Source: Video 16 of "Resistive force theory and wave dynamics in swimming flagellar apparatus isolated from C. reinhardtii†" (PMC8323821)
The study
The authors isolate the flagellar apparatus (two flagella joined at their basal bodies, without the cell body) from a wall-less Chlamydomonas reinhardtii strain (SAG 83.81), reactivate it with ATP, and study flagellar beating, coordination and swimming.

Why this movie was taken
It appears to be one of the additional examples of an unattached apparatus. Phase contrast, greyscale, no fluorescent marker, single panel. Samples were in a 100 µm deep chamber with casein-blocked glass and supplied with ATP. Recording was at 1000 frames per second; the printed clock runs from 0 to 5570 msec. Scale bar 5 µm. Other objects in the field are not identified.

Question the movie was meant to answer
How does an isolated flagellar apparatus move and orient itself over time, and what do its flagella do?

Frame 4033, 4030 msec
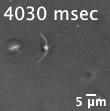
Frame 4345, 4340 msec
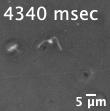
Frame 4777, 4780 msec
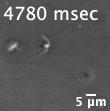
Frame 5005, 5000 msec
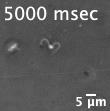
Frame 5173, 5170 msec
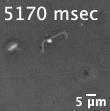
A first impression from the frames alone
The apparatus steers toward its faster, shorter flagellum, so the slower one turns it. Seen: the junction leads and the shared concave side trails. At 4030 the shorter flagellum is on the left of the direction of advance and the longer one on the right. The path then bends left, toward the shorter flagellum, by 4340, and the 5000-5170 advance keeps this arrangement. Established: with two breaststroke-like paddles at negligible inertia, the side that pushes more swings the body away from itself. Inference: the longer flagellum gives more time-averaged turning moment despite its lower apparent beat rate, so reach or waveform outweighs frequency. The notes report unequal torque but do not say which flagellum wins.

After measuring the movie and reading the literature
Swimmer turns toward its faster, weaker-beating flagellum
In one pair of isolated algal flagella the slower flagellum stayed on the outside of the turn in all six stretches measured, and a planar drag model attributes this mainly to its larger bending wave, with its greater length helping and its lower beat rate opposing.

First, what was not tested. The cause of the turn comes from a planar model of one apparatus, without error bars from resampling. The movies with one inactive flagellum, which would test it experimentally, were not opened. Only the in-focus quarter of this three-dimensional motion could be traced.

Two flagella still joined at their bases, without a cell, swim in a tilted loop that comes into focus about every 0.8 s. The first reader said that the swimmer bends toward its faster, shorter flagellum. That is seen in 6 of 6 spells: inside the turn a flagellum about 8.9 um long beating near 28 Hz, outside one about 11.4 um long near 20 Hz, turning at 5.3-6.7 rad/s. Base-to-tip reach, however, is equal.

Why does the slower one win? I put the traced beats into resistive force theory, a local drag model that the authors validated on their own apparatus. It predicts the right direction in 6 of 6 spells, at 5.1 rad/s on average against about 6, and a third too low in the last. Stopping the fast flagellum in the model strengthens the turn; stopping the slow one reverses it. Equal rates increase the turn, equal lengths leave about 60%, and equal beat shapes nearly abolish it. The important part of the shape is the travelling bend (curvature amplitude about 0.37 against 0.25-0.28 per um, two spells), not the resting bend. The amplitude gap is at mid-shaft and absent near the tip. Length is a real second contributor, up to +3.6 rad/s alone. So 'waveform outweighs frequency' is supported for this swimmer; 'reach' is not.

The arrangement appears in 4 of 4 apparatuses looked at: this one; s007, on noisy fits; Video 15, from tracks, with about equal lengths; and the paper's Fig 1G. That is too few for a rule, and torque was not computed for the other three.

The paper goes most of the way. It plots the arrangement twice, without comment in the text I read, and its Fig 8B simulation shows that a slower flagellum with larger amplitude can set the direction, while at equal amplitude the faster one does. What is added is the measurement in this movie and in s007, and the split by property in one apparatus. A possible root, untested, is that in live cells the trans flagellum can beat about 30% faster with a smaller envelope than cis (PMC3973360); no eyespot remains here.

A decisive test would score turn side, rate, amplitude and length in all ten apparatuses, with one basal body labelled.

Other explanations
1. Length or reach alone sets the turn. Against: equalising length leaves 60% of the turning; mean reach is equal; Video 15 turns the same way with about equal lengths. For: length alone, with the large waveform, gives +3.6 rad/s. 13% as the main cause.
2. The faster flagellum drives the turn, as in the paper's Fig 8A. Against: frequency alone gives the wrong sign and freezing the fast flagellum increases turning. 2%.
3. Phase difference or base angle sets the turn. Against: the rates drift through all phases while turning persists; +/-10 degrees leaves 4.98-5.28 rad/s. 3%.
4. Tilt, focus or tracking creates the waveform difference. Same lengths and rates in six spells argue against it, but every spell has the same viewing geometry, so repetition does not exclude a systematic bias. 7%.
Viewing side is not a rival: turning toward the faster flagellum is the same from either face.

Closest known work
Nearest: PMC8323821 (source, opened). Same: the arrangement is plotted in two apparatuses and the amplitude-beats-frequency mechanism is simulated. Left as new: the arrangement measured in this movie (6 of 6 spells) and in s007, and a split by measured waveform, length and rate for one real apparatus.
PMC3973360 (passages opened): in live cells the trans flagellum has a mode about 30% faster with attenuated beat while cis keeps the full stroke; cis-only cells beat slower than trans-only cells, and a similar split in reactivated models is cited there (Kamiya and Witman 1984, not opened). Same fast-weak/slow-strong pairing; differs in being whole cells, with turning not tested in the passages read.
PMC11098555 and PMC7616080 (search abstracts only, not opened): differential beating amplitude in steering; faster, distinct waveform of ptx1 in antiphase.

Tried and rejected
Length as sole cause (counterfactuals and Video 15). Base angle as cause (weak effect). Static curvature as the main difference (transferring it did not reduce turning). First Video 15 length extraction gave no valid frames; redone with 363 of 500 frames. Phase-averaged body-frame velocity pointed the wrong way because it ignores rocking; replaced by path integration. s007 lengths (8.3 vs 8.9-9.5 um) not relied on because of tilt and misfits. Videos 18-20 (one active flagellum), the natural experimental version of the freezing test, were not opened: the five openings were used.

